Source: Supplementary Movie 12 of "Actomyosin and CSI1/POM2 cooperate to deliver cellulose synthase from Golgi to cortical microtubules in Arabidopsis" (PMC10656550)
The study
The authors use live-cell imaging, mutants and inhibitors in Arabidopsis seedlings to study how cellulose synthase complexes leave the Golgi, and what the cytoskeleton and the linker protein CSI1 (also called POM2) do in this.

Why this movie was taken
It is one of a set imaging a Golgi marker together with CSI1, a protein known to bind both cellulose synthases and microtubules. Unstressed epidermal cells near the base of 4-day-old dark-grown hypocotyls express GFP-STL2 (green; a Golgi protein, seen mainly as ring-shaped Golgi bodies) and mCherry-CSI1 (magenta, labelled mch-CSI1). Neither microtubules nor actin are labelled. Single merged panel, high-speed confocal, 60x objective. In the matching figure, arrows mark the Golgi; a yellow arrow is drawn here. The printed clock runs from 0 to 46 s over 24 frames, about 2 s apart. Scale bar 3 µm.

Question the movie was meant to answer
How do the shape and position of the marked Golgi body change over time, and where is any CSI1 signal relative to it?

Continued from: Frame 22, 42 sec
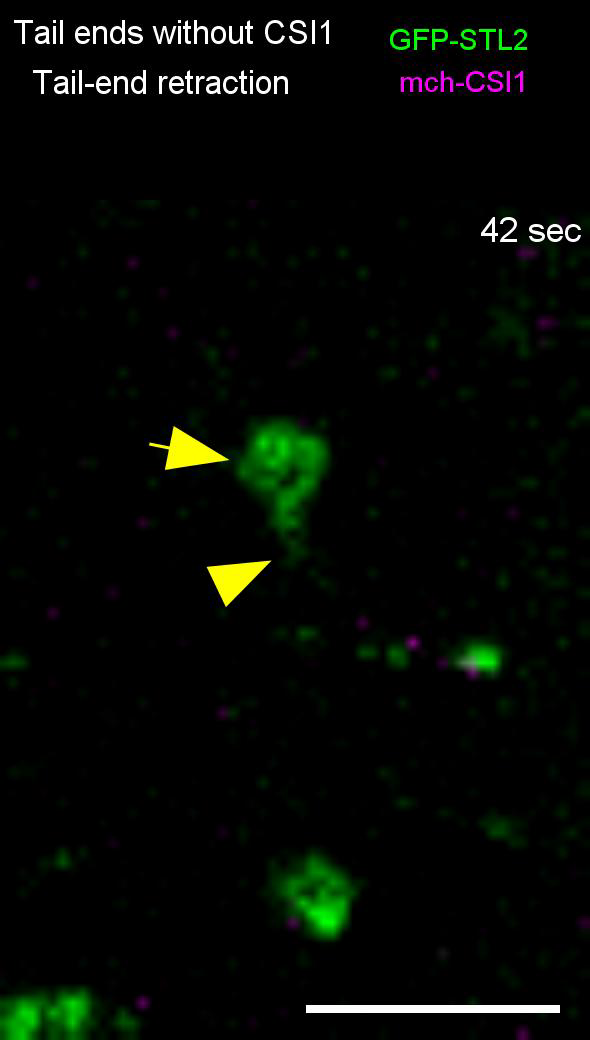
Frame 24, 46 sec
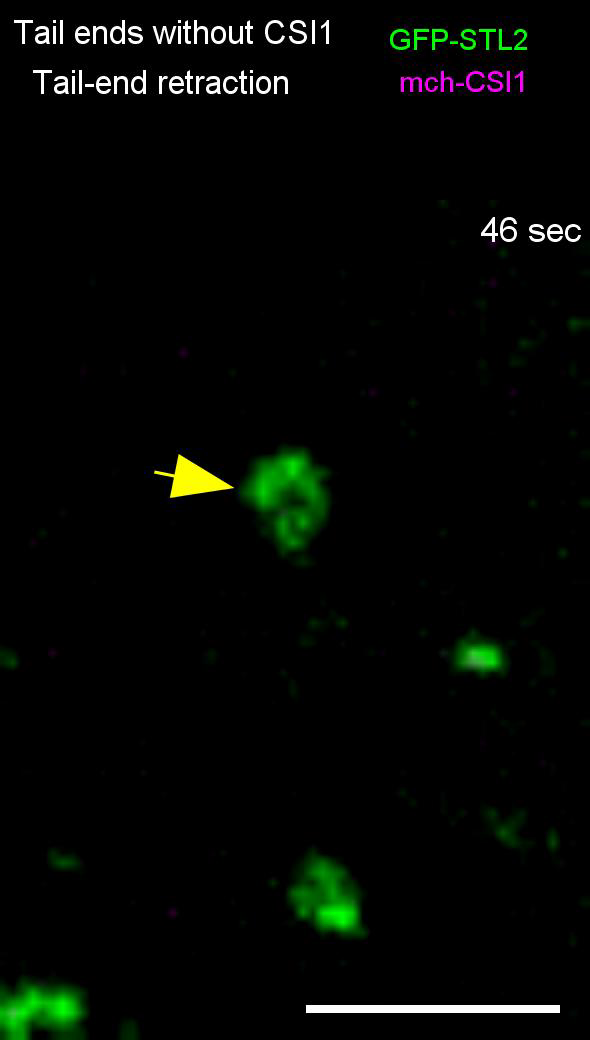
The Golgi body finishes losing its tail and returns to a compact form. By 44 s the taper has shrunk to a blunt corner and the structure has shortened from about 1.7 to 1.2 µm; by 46 s STL2 forms a slightly elongated, uneven ring with only a faint nub. Tubule membrane has probably been drawn into the cisterna once nothing held its end, but the ring does not brighten, so how much STL2 came back is uncertain. A faint STL2 streak lies near the old tail end at 44 s and only specks by 46 s, so a small fragment could have been severed and left behind.

The freed body does not run on: it hardly moves by 44 s, then drifts about 0.3 µm back toward the old tip. This weakens my earlier suggestion that a continuing pull carried it onward.

The faint STL2 row toward the CSI1-bearing punctum is no longer visible from 44 s. Its loss soon after the tail's release may mean the two were connected, though background signal also drops in these frames. A weak CSI1 speck on the body at 44 s does not persist. This tail therefore formed, held and retracted without stable detectable CSI1, while the CSI1-bearing punctum stayed fixed. That fits CSI1 stabilising some sites, but one example cannot show it is required.

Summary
Golgi bodies assemble cellulose synthase complexes and, as known from other work, generally travel on actin with myosin. Here one Golgi body moved while part of its membrane was held in place. At 0 s it was a compact STL2 ring beside a cluster that dispersed over the next 10 s, leaving small STL2 puncta, one with CSI1. By 6 s the ring had drawn out a blunt point. The body then moved away while the tail end stayed nearly fixed, so the cisterna became a funnel (16 s) and then a V with a thin tail (22 s), about 2.4 µm overall. From 24 to 38 s it swung about the held end, probably because pull and hold were near balance. The hold then failed: the tip moved toward the ring from 40 s, and the body was compact again by 46 s, about 1.4 µm from where it began. Actomyosin pulling and a cortical tether are inferred, since neither cytoskeleton was labelled.

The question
The movie answers this clearly for shape and position, and partly for CSI1. The marked Golgi body goes from ring (0 s) to short point (6 s), stretched tail (22 s), lopsided pivoting body (32 s) and compact ring (46 s), with retraction at 40-44 s. CSI1 appears on or near it only as passing, noise-like specks, including one at the tip at 32 s; specks at the tail end are no more frequent than expected by chance. The only stable CSI1 lies on a separate STL2 punctum about 2 µm from the tail end. The tail was thus held for over 30 s without stable detectable CSI1, then retracted. One example cannot show that lacking CSI1 caused the retraction, and weak CSI1 could be missed.

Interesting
First, a tail can be held without lasting CSI1. In the companion *csi1-3* mutant movie a tail also draws out, is roughly held for about 8 s and retracts, so a first hold need not involve CSI1. Another tether may act first; the legend of a companion movie with labelled microtubules attributes retraction to the tail end detaching from them. The hold is fairly certain, its identity here unknown. Comparing hold times in wild type and *csi1-3* with microtubules labelled would test this.

Second, the CSI1-bearing punctum stayed put after the neighbouring Golgi body left, whereas one STL2 punctum without steady CSI1 drifted and was gone by 26 s. A fainter third, with only intermittent CSI1, stayed throughout, so the link between CSI1 and staying is suggestive. CSI1 is known to label cortical compartments carrying cellulose synthase but not Golgi bodies (PMC3952479), so the punctum could be such a compartment left by the Golgi body. From about 16 to 42 s a faint, straight row of STL2 also lay between it and the tail end, perhaps a membrane strand or one shared microtubule. The row is well supported, its identity a guess. Labelling cellulose synthase and microtubules, then applying oryzalin, would test both.

Third, the tail lengthened over more than 15 s but withdrew within about 6 s, and the freed body did not run on. Membrane tension may drive recoil after the pull has eased, but the ring did not brighten as the tail vanished, so some STL2 may have been severed or lost from focus. I am moderately sure of the timing, less of the cause. Laser-cutting tails, or disrupting actin with latrunculin once tails have formed, would test this.

